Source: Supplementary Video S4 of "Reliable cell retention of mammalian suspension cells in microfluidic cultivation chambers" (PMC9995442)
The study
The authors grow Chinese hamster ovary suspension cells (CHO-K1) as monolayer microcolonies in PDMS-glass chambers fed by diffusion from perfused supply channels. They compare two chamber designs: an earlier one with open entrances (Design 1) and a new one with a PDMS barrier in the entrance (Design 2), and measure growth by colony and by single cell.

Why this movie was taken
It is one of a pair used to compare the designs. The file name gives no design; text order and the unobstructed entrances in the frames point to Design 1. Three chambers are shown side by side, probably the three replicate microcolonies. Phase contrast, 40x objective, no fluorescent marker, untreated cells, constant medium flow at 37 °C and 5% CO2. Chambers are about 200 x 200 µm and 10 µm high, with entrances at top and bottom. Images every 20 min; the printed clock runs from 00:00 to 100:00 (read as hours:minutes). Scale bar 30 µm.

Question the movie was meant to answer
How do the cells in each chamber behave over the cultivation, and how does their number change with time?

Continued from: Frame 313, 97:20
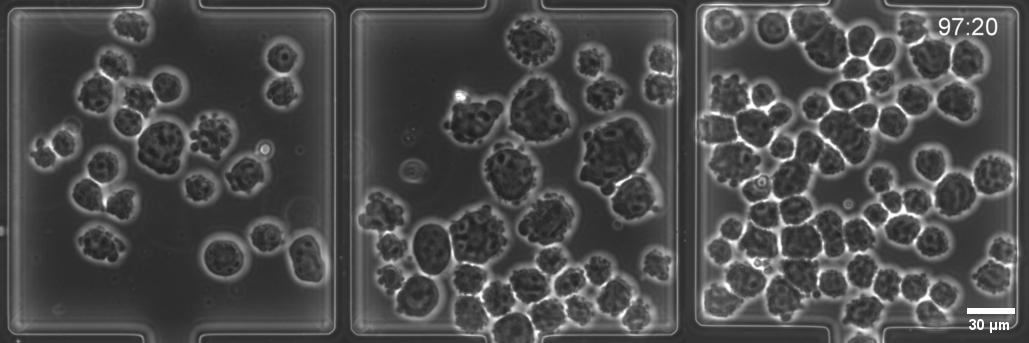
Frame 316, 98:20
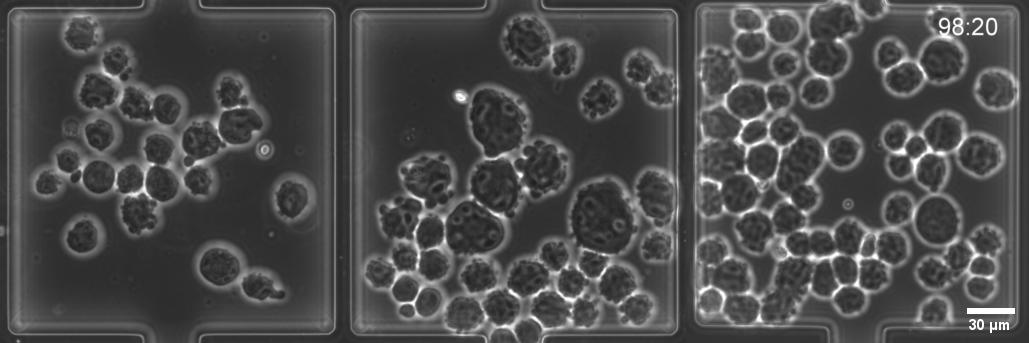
The middle colony now gains the most, from 29–30 to about 31–32 cells, because two long-prepared mitoses finish. Its smooth oval cell gives two touching cells by 98:00, and the smooth round cell near the lower side wall holds its shape through 98:00, then is replaced by two small cells and a much smaller body at 98:20, perhaps a shed fragment or a very unequal product.

In the left chamber, two smooth, similar cells occupy the place of the lobed large cell by 97:40. That cell therefore was probably dividing late, so the earlier suggestion of mitotic exit without division looks less likely. The total stays near 21, and unseen exit may offset the birth.

The middle's largest cell stretches against a neighbour at 98:00, then becomes a compact oval about 45 µm long, still undivided, so its cortex is deformable. In the right colony, a large cell becomes round and smooth by 98:20, possibly entering mitosis, while the count stays just under 60.

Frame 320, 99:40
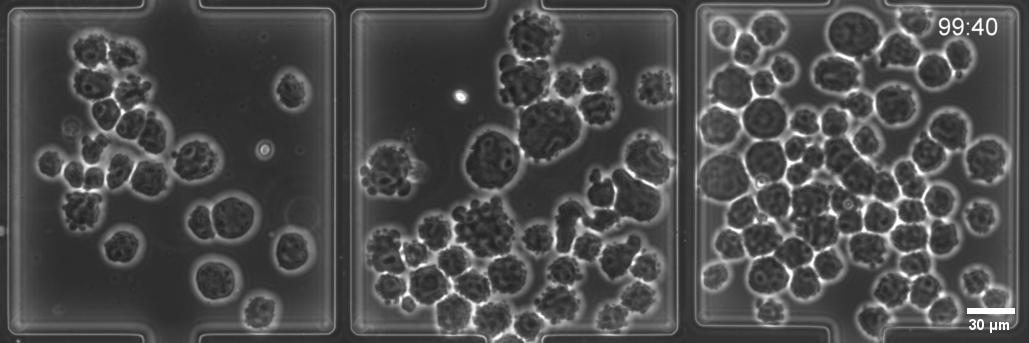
The middle chamber's largest cell enters mitosis, but apparently does not split into two equal daughters. It is rough and rounded at 98:40, smooth and oval at 99:00, and drawn out with an off-centre bulge at 99:20. By 99:40 a bent cell about 30 µm across and several smaller, irregular bodies occupy its place. Probably born at 83:40, it reaches mitosis after about 15 hours, so its cycle was not delayed. The sequence fits very unequal, possibly multipolar, cytokinesis, as can occur in polyploid cells. Spindles are not visible, however, and neighbours may account for some of the small bodies, so daughter number and viability are uncertain. Including these, that colony reaches about 33–35.

In the right chamber, a large central cell is single at 99:00, two-lobed at 99:20 and two touching cells at 99:40, while a smooth upper cell becomes a pair by 99:20. The total nevertheless stays near 60, so exits or counting error may hide births. Cells there move into the open centre and flatten against one another, probably through motility and pushing. The left holds about 22.

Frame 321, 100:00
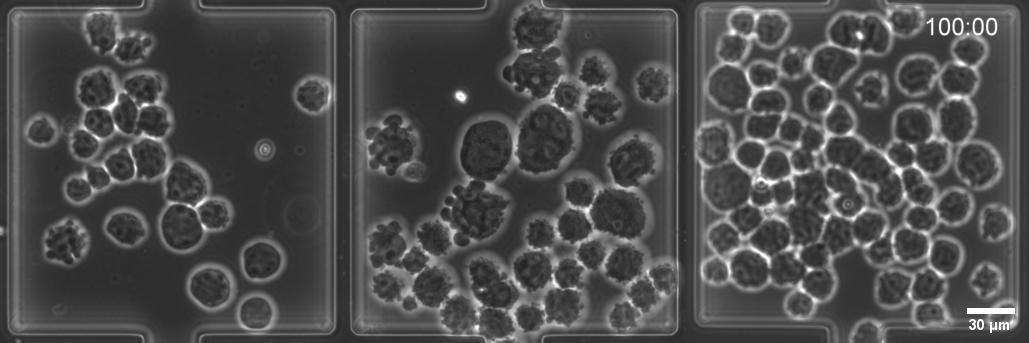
The right colony ends with another large cell in cytokinesis. The upper giant, round and smooth at 99:40, now has two broad lobes with a bright point at the cleft, probably where the cleavage furrow is closing; separation is not shown. In the middle chamber, the irregular bodies from the dividing giant are replaced by a rough, rounded cell about 35 µm across and smaller, rough, round cells. That strengthens the reading of an unequal division producing intact cells, though neighbours still obscure exact parentage. Another large cell there is smooth, possibly entering mitosis, while coarsely blebbing ones persist.

Over 100 hours the colonies grew from two to about 22 cells, three to about 34 and three to about 60. That is a net doubling every 23–29 hours, slower than the early 15–17-hour sister cycle. Escape through open entrances and divisions that reverse or yield too few lasting cells probably explain much of the gap, since most large cells followed here reached mitosis about every 15 hours. Dividing cells show proliferation has not stopped.

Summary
Suspension-adapted CHO cells stayed rounded, grew, divided and often stayed in loose contact. Mitosis usually began with loss of the rough margin and ended with a touching pair; the margin then became rough again. The first divisions came by 02:20–03:40. The left founders, probably sisters, divided together at 15:00–17:00, but their daughters' divisions were spread over 31:00–36:20.

The colonies then diverged: at 63:20 they held about 12, 12 and 37 cells. The middle colony lagged because cells left through its lower entrance and some divisions failed: daughters re-fused at 22:40, a furrow regressed at 46:20, and a giant left mitosis undivided at 52:00. The resulting giants kept cycling, with mitoses near 36:40, 51:20, 66:20, 83:00 and 99:00, about 15–17 hours apart. The right colony fell from about 46 to 29 cells between 76:20 and 76:40, probably by escape, and recovered by 86:40. A cell entered the left chamber at 92:20–93:00, and another probably at 96:20. Divisions continued to 100:00, so medium exchange still supported proliferation.

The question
The movie answers partly. Cells in all chambers divide, wander and reversibly cluster, and numbers rise from two to about 22, three to about 34 and three to about 60 between 00:00 and 100:00. These are net doubling times of roughly 29, 28 and 23 hours, against an early sister cycle of 15–17 hours and about 20 hours for CHO-K1 in a related chip (PMC8554123). The rise is uneven: the middle stalls near 38:00–52:40, the right drops at 76:40, and the left hovers at 18–21 from 86:40 to 91:20. Because cells cross the open entrances, and some divisions reverse, counts do not give division rates. Late counts are approximate, and one movie cannot compare designs.

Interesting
First, failed or multipolar division, rather than a slow cycle, makes most of the giants (22:40, 46:20, 52:00; fragmenting left cells at 52:40 and 75:40; unequal splits at 37:40, 86:40 and 99:40). One giant, born at 67:40, did take about 22 hours. Confining HeLa cells to 3–7 µm increases unequal and multi-daughter divisions, some of which re-fuse (PMC3382600), so the 10 µm ceiling may contribute. Confidence is high for the failures, low for the cause. Live DNA and tubulin labels, with taller chambers, would test it.

Second, coarse lobes, probably blebs, last for hours on several intact cells, especially in the middle chamber (86:40, 96:20, 100:00). Weak membrane–cortex attachment is plausible, stress or early damage possible. My confidence is moderate. Membrane and actin reporters, a viability dye and myosin inhibition would help.

Third, cells roam individually, early on typically about 7 µm per 20 minutes, yet some 17 left the right chamber within one such interval. Confinement-driven amoeboid motility probably explains the roaming; the exodus may be a local flow disturbance. Confidence is moderate for motility, low for the exodus. Tracer beads, faster imaging and actomyosin inhibitors could separate them.

